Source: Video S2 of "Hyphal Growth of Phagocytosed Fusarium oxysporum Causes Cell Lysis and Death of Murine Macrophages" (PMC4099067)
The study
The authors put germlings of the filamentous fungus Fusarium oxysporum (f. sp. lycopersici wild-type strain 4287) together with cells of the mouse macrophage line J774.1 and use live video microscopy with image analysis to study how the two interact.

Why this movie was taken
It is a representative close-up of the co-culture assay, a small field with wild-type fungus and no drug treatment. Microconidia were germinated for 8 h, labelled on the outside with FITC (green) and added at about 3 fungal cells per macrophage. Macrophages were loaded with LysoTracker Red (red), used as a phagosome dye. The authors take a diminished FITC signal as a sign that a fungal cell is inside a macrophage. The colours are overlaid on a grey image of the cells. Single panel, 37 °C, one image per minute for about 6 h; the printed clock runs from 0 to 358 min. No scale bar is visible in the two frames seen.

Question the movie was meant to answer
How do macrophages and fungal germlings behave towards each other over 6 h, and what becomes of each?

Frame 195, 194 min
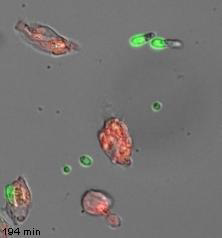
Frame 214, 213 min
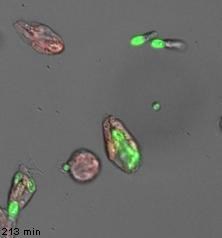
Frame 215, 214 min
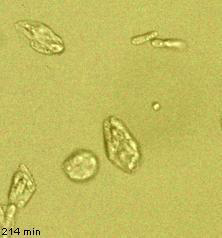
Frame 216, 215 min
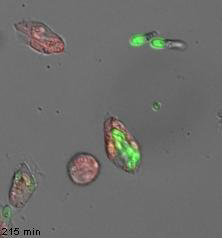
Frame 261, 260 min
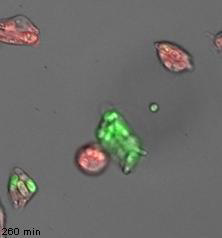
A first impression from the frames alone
Separate phagosomes lose and regain acidity together, in one macrophage only. Seen: the fungi in this macrophage lose FITC together in single minutes (234, 236), all stay dark at 242-249 min, then brighten again by 255 before FITC stays on at about 269. FITC in the central cell and in free fungi stays on over the same minutes, so an exposure fault is unlikely. Known: FITC dims in acid, and Candida phagosomes show pH flashes attributed to tearing and repair (PMC6134096). Inference: independent tears should not be synchronous. Synchrony points to one shared compartment holding several fungi, or to a cell-wide switch in proton pumping or counter-ion flow. LysoTracker is weak during the dark spell at 245 min, so recovery of acidity is not independently confirmed.

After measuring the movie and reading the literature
Swallowed fungi flash on and off before lysis
In three macrophages, swallowed Fusarium repeatedly lit up and went dark, often within a minute, as if the compartment around them lost and regained acid several times; in one of these cells two fungi switched together while a third largely kept its own timing.

What could not be tested comes first. These movies have no ratiometric dye and no membrane marker, so pH, tearing, repair and fusion are inferred. LysoTracker, the only cross-check, runs moderately opposite to FITC in S2 (r about -0.5 to -0.6), but does not follow the one-minute dips, and shows no relation in S1 (r 0.05 and 0.01).

What is seen is that the green signal of swallowed Fusarium does not simply vanish at uptake and return at lysis. In the lower-left macrophage the middle fungus turns bright at 227 min (16 to 90) as its LysoTracker halves. It then dips with its right-hand neighbour at 229, 234 and 236, and both fade at 240-242. The first reader said all fungi did this. The left one did not: it holds 55-65 over 233-237. All three are dark at about 242-249, left leading at both ends. The middle/right match (r 0.84) beats all 38 time shifts; middle/left (0.25) does not. Right/left (0.30) narrowly does, so the left fungus is not wholly independent. The cell balloons at about 269-271 and the signal stays on.

Focus is an unlikely cause at 234-237: the field jumps at 233, and the left fungus and central macrophage are steady afterwards. The recovery near 250 overlaps a disturbance and is less secure.

The flashing recurs in two S1 macrophages, of roughly 30 in view by eye: 15 off-switches in one and 3 in the other. For 10 of 12 one-minute offs a green cluster elsewhere changes by under 10%; at 180 and 183 it also falls to 0.71, so those two are doubtful. None was found in S3 or S4, but the detector is weak on moving cells. Paired switching with a third fungus out of step was measured in one macrophage only.

The best account is pH flashing under hyphal stretch, as shown for Candida with a ratio dye (PMC6134096), with the pair probably sharing one compartment. A cell-wide influence on the long dark spell stays possible. The source text passages and all six figures do not report the flashing. What is left as new is the case in Fusarium and one pair flashing as a unit. Practically, in these three macrophages FITC dimming and return did not mark uptake and lysis cleanly.

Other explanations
1. Cell-wide switch of proton pumping or counter-ion flow (about 15%). For: all three fungi dark over about 242-249, and right/left coupling weakly above chance. Against: left ignores the 234 and 236 dips, leads at 240 and 250, and is bright during the middle fungus's 259-265 dip.
2. Focus, stage or section shift (about 5-10%). For: S2 jump at 233 and disturbance near 249-256; apparent field-wide dimming of free fungi in S1 at 13-15 min; at the S1 offs at 180 and 183 the extracellular-looking reference also falls to 0.71. Against: left and central cell steady at 234-237; for the other 10 of 12 S1 one-minute offs the reference is 0.91-1.07; FITC change does not follow focus change in the larger S1 series (r 0.10). In the second S1 cell the link is weak (r 0.17; 0.33 with bright-field highlights).
3. Exposure or codec fault (under 5%). For: blocky chroma; overexposed frames at 120, 148 and 214. Against: dips follow outlines and cross block borders.
4. Three independent compartments coinciding by chance (about 10%). Against: middle/right beats all 38 shifts and stays 0.61 without the two sharpest dips.

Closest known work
Nearest: PMC6134096 (opened, passages). Candida albicans phagosomes in RAW macrophages show rapid 'pH flashes', up to 6, by ratio imaging every 5 s, attributed to tears and repair before irreversible rupture. Same: repeated transient neutralisation before a permanent change. Differs: Candida; a separate trace per phagosome; nothing on synchrony or fusion in the passages read. Left as new here: flashing in Fusarium (3 macrophages) and one pair of fungi flashing as a unit (1 macrophage).
PMC7713255 (opened, passages): calcium-driven lysosome insertion keeps Candida phagosomes intact; not flashing.
PMC9538179 (opened, passages): some Cryptococcus phagosomes acidify and then lose acidity; no repeated recovery in the passages read.
PMC10581180 (opened, passages): repair machinery on Candida phagosomes.
PMC9842589 (abstract only): particles and Aspergillus conidia in one phagolysosome, so shared compartments are known.
PMC6199499 (abstract only): commentary on PMC6134096.
No Fusarium report turned up in one search.

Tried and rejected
- 'All fungi dip together at 234 and 236': rejected, left does not.
- 'One macrophage only': rejected, 2 more in S1.
- LysoTracker as confirmation: moderate in S2, absent in S1; not claimed as confirmation.
- Strict detector missed the moving S1 cells; looser versions found them, so its negatives are weak.
- Loose-detector hits at 37 min (S2) and 13-15 min (S1, S3) were dropped because many places dim at once.
- Template matching of S2 into S1 failed (best 0.23); independence of the two fields is assumed, not shown.
- Per-fungus synchrony in the second S1 cell was viewed but not measured.

